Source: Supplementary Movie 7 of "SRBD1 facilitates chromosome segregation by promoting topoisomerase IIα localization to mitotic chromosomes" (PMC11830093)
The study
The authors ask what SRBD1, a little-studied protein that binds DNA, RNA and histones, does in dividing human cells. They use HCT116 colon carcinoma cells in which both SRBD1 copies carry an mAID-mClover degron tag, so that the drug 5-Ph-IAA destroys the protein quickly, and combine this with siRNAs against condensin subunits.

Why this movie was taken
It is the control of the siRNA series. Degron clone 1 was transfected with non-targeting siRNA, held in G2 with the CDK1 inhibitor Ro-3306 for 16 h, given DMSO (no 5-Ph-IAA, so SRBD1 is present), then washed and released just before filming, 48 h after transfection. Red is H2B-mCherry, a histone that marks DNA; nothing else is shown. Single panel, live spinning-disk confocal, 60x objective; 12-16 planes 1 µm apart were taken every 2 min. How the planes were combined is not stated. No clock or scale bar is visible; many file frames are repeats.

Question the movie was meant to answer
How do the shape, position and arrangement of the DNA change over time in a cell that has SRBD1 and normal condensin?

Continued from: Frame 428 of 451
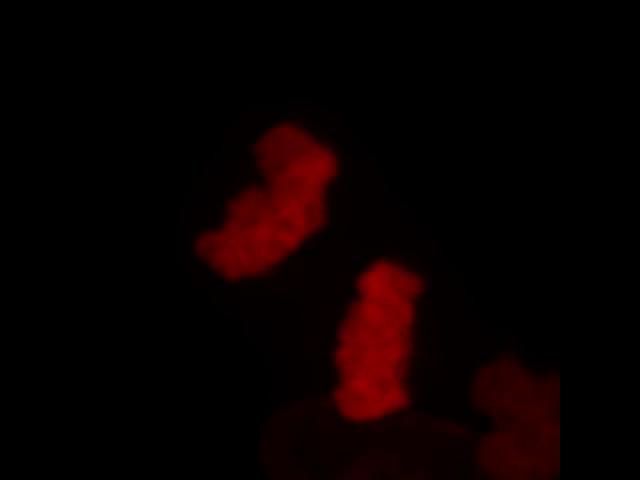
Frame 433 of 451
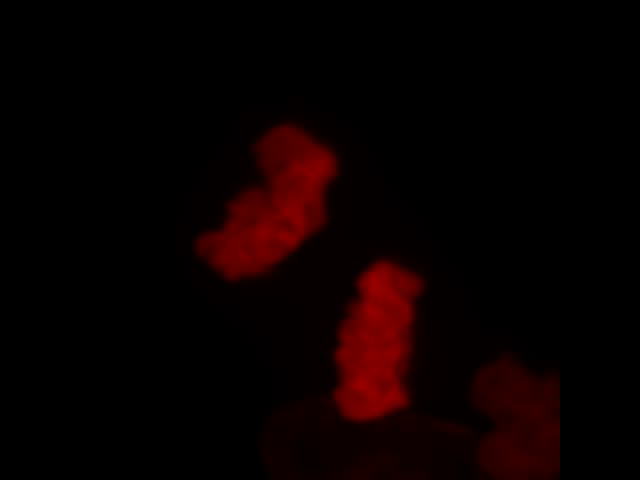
The two sister chromatin sets do not visibly change over this interval. Both keep the same position, spacing and outline, the lower set stays turned out of parallel with its sister, and the dimmer lobes flanking the upper set's dense band neither grow nor fade. The small differences in H2B-mCherry texture are no larger than image refinement, and the neighbouring nuclei are equally still.

These frames are probably repeats of one 2-min acquisition, so the stillness does not show that pivoting or remodelling has stopped. It also leaves open whether the dimmer lobes are early decondensation or chromatin lying deeper in the cell; decondensation should make both sets broaden and dim in later acquisitions as nuclei re-form. Probable telophase remains the best reading, and the gap between the sets is still free of any visible chromatin bridge.

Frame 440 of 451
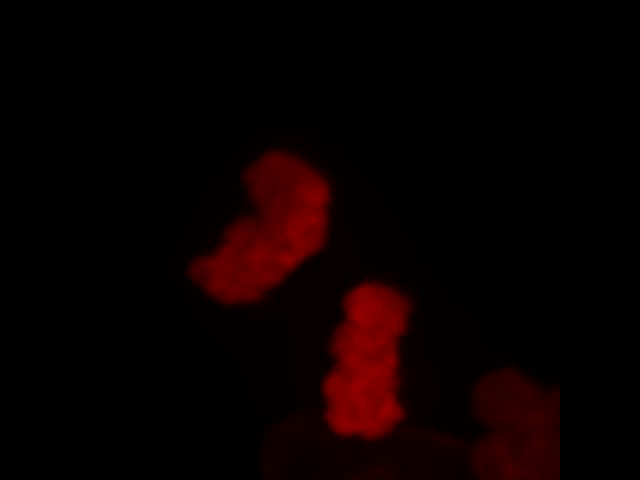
The two sister chromatin sets remain in probable telophase, and the upper one is becoming a smoother, more continuous mass. Over two steps, probably two acquisitions, the upper set's edge toward its sister fills out and its dimmer lobes round up on the side away from it. Chromosome clustering and membrane reassembly could do this. Early decondensation could add to it, but sister sets normally decondense together and the lower one stays dense and bright, so tilt or depth probably explains much of the dimness.

The lower set's side indentations return and its end becomes slightly notched, so the fusion I described at frame 428 was not a steady trend; lobes are probably still shifting, or turning in view. Both sets again move the same way, somewhat farther than the neighbours, so drift accounts for only part of it. The spacing shrinks slightly at most, as expected once spindle elongation has ended. The side neighbour's lobes also round up, fitting its own mitotic exit. The gap remains free of visible chromatin bridges.

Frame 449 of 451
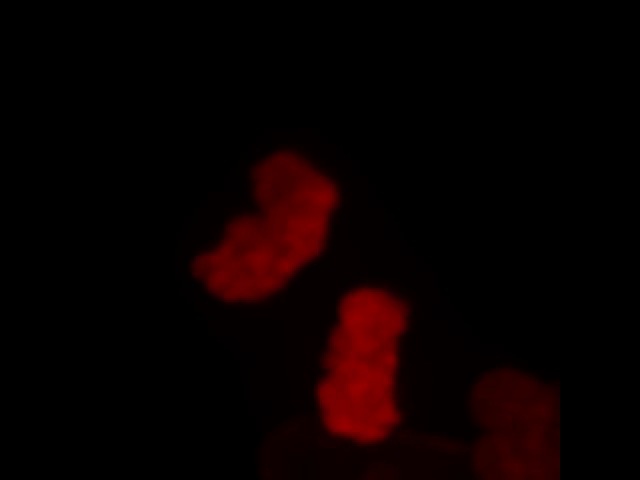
The two daughter chromatin sets pivot slightly around each other in probable telophase. After probable repeat frames, a single step moves the upper set one way and the lower set the opposite way across the division axis, each by only a few percent of their spacing, which stays nearly constant. Opposed motion cannot be drift, and the side neighbour holds still, which supports the pivoting suggested at frame 428. The near edge of the dim nucleus recedes about as far as the lower set advances, as if the daughter were pushing on it. Cortical forces as the daughters divide and respread, or remaining spindle microtubules turning, could drive the pivot, but none of these is labelled.

The notched end of the lower set rounds off while its side indentations persist, fitting lobes that settle unevenly as membranes probably reassemble. The upper set keeps its dimmer outer lobes and fades a little without broadening, and the lower set stays as bright, so this step adds no clear decondensation.

With the movie almost over, this control has compacted, aligned and split its chromosomes without a lasting visible bridge or laggard; re-formed interphase nuclei and completed cytokinesis have not been seen.

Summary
On leaving G2, CDK1 and the condensins compact replicated DNA, the spindle aligns it, and separase lets sisters part; here H2B-mCherry shows only the DNA. The image changes every six file frames, so each image is probably one 2-min acquisition and the movie spans about 150 min, though no clock confirms this. Chromatin filled a smooth, cleft nucleus through frames 1-25, then became grainy (about 32) and coarsened in prophase (44-50). Rods emerged by 65, and the common nuclear outline was lost by 74, probably after envelope breakdown. Chromosomes formed a C and then a radial rosette (133), filled its centre (189), and gathered into a ragged plate (248) that tightened by 304. Sisters began to separate at 314, roughly 80 min after probable breakdown, and two sets were distinct by 332-337. Trailing arms cleared, and by 412 the sets were broader, lobed masses. To the end they changed shape and pivoted, while their spacing rose by about a tenth and partly fell back, probably in telophase. Partial decondensation is likely, but smooth daughter nuclei and completed cytokinesis were not seen.

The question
With SRBD1 and normal condensin, DNA changes from a diffuse nucleus (1-37) to distinct rods (65-133), a rosette (133), an equatorial plate (248-313), two separated sets (337-361) and lobed masses (412-449). Trailing arms spanned the gap only briefly, one dim arm lagged and was drawn in, and no lasting visible bridge or laggard followed. The movie answers this clearly for one cell's sequence of shapes and positions through segregation. It answers only partly for exact timing, three-dimensional arrangement and nuclear re-formation: spindle tilt, unknown plane combination and the absent clock limit these. The long prometaphase appears in the paper's other control of this clone (Movie 1, 75-80 min if its images are also 2 min apart), so it is probably not peculiar to this cell; G2 release or light exposure could contribute. Ultrafine histone-free bridges would be invisible. This control alone cannot show that SRBD1 or condensin causes the clean outcome; that needs the depleted cells.

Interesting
1. The chromosomes first cleared the side of the nuclear cleft, forming a C around it (50-74). A centrosome there may deform the envelope and push arms aside; in the paper's tubulin-labelled control (Movie 5), both centrosomes sit against the prophase nucleus and chromosomes clear that side. Confidence: moderate. Label centrosomes, microtubules and lamin, and test whether dynein inhibition or brief nocodazole removes the effect.

2. From about 416 the lower sister set turned out of parallel with the upper one, reaching about 30° by the end, and the sets finally shifted a little in opposite directions (446). Daughters may pivot as they divide and respread; in Movie 5 sister sets tilt about the midzone bridge. Relative rotation in the image is fairly certain; the cause is not, and the upper set's falling total signal suggests tilt in depth too. Three-dimensional imaging with tubulin, membrane and myosin markers, plus myosin inhibition, would separate cortical forces from tilt.

3. The dim neighbour stayed in interphase while both brighter cells entered mitosis, and its near edge flattened and receded as the lower daughter approached (397-449). It may have been outside G2 or recovered slowly, and may have been squeezed. Flattening is moderately certain; both causes are guesses. A FUCCI reporter, a membrane marker and longer filming of many cells would test them.

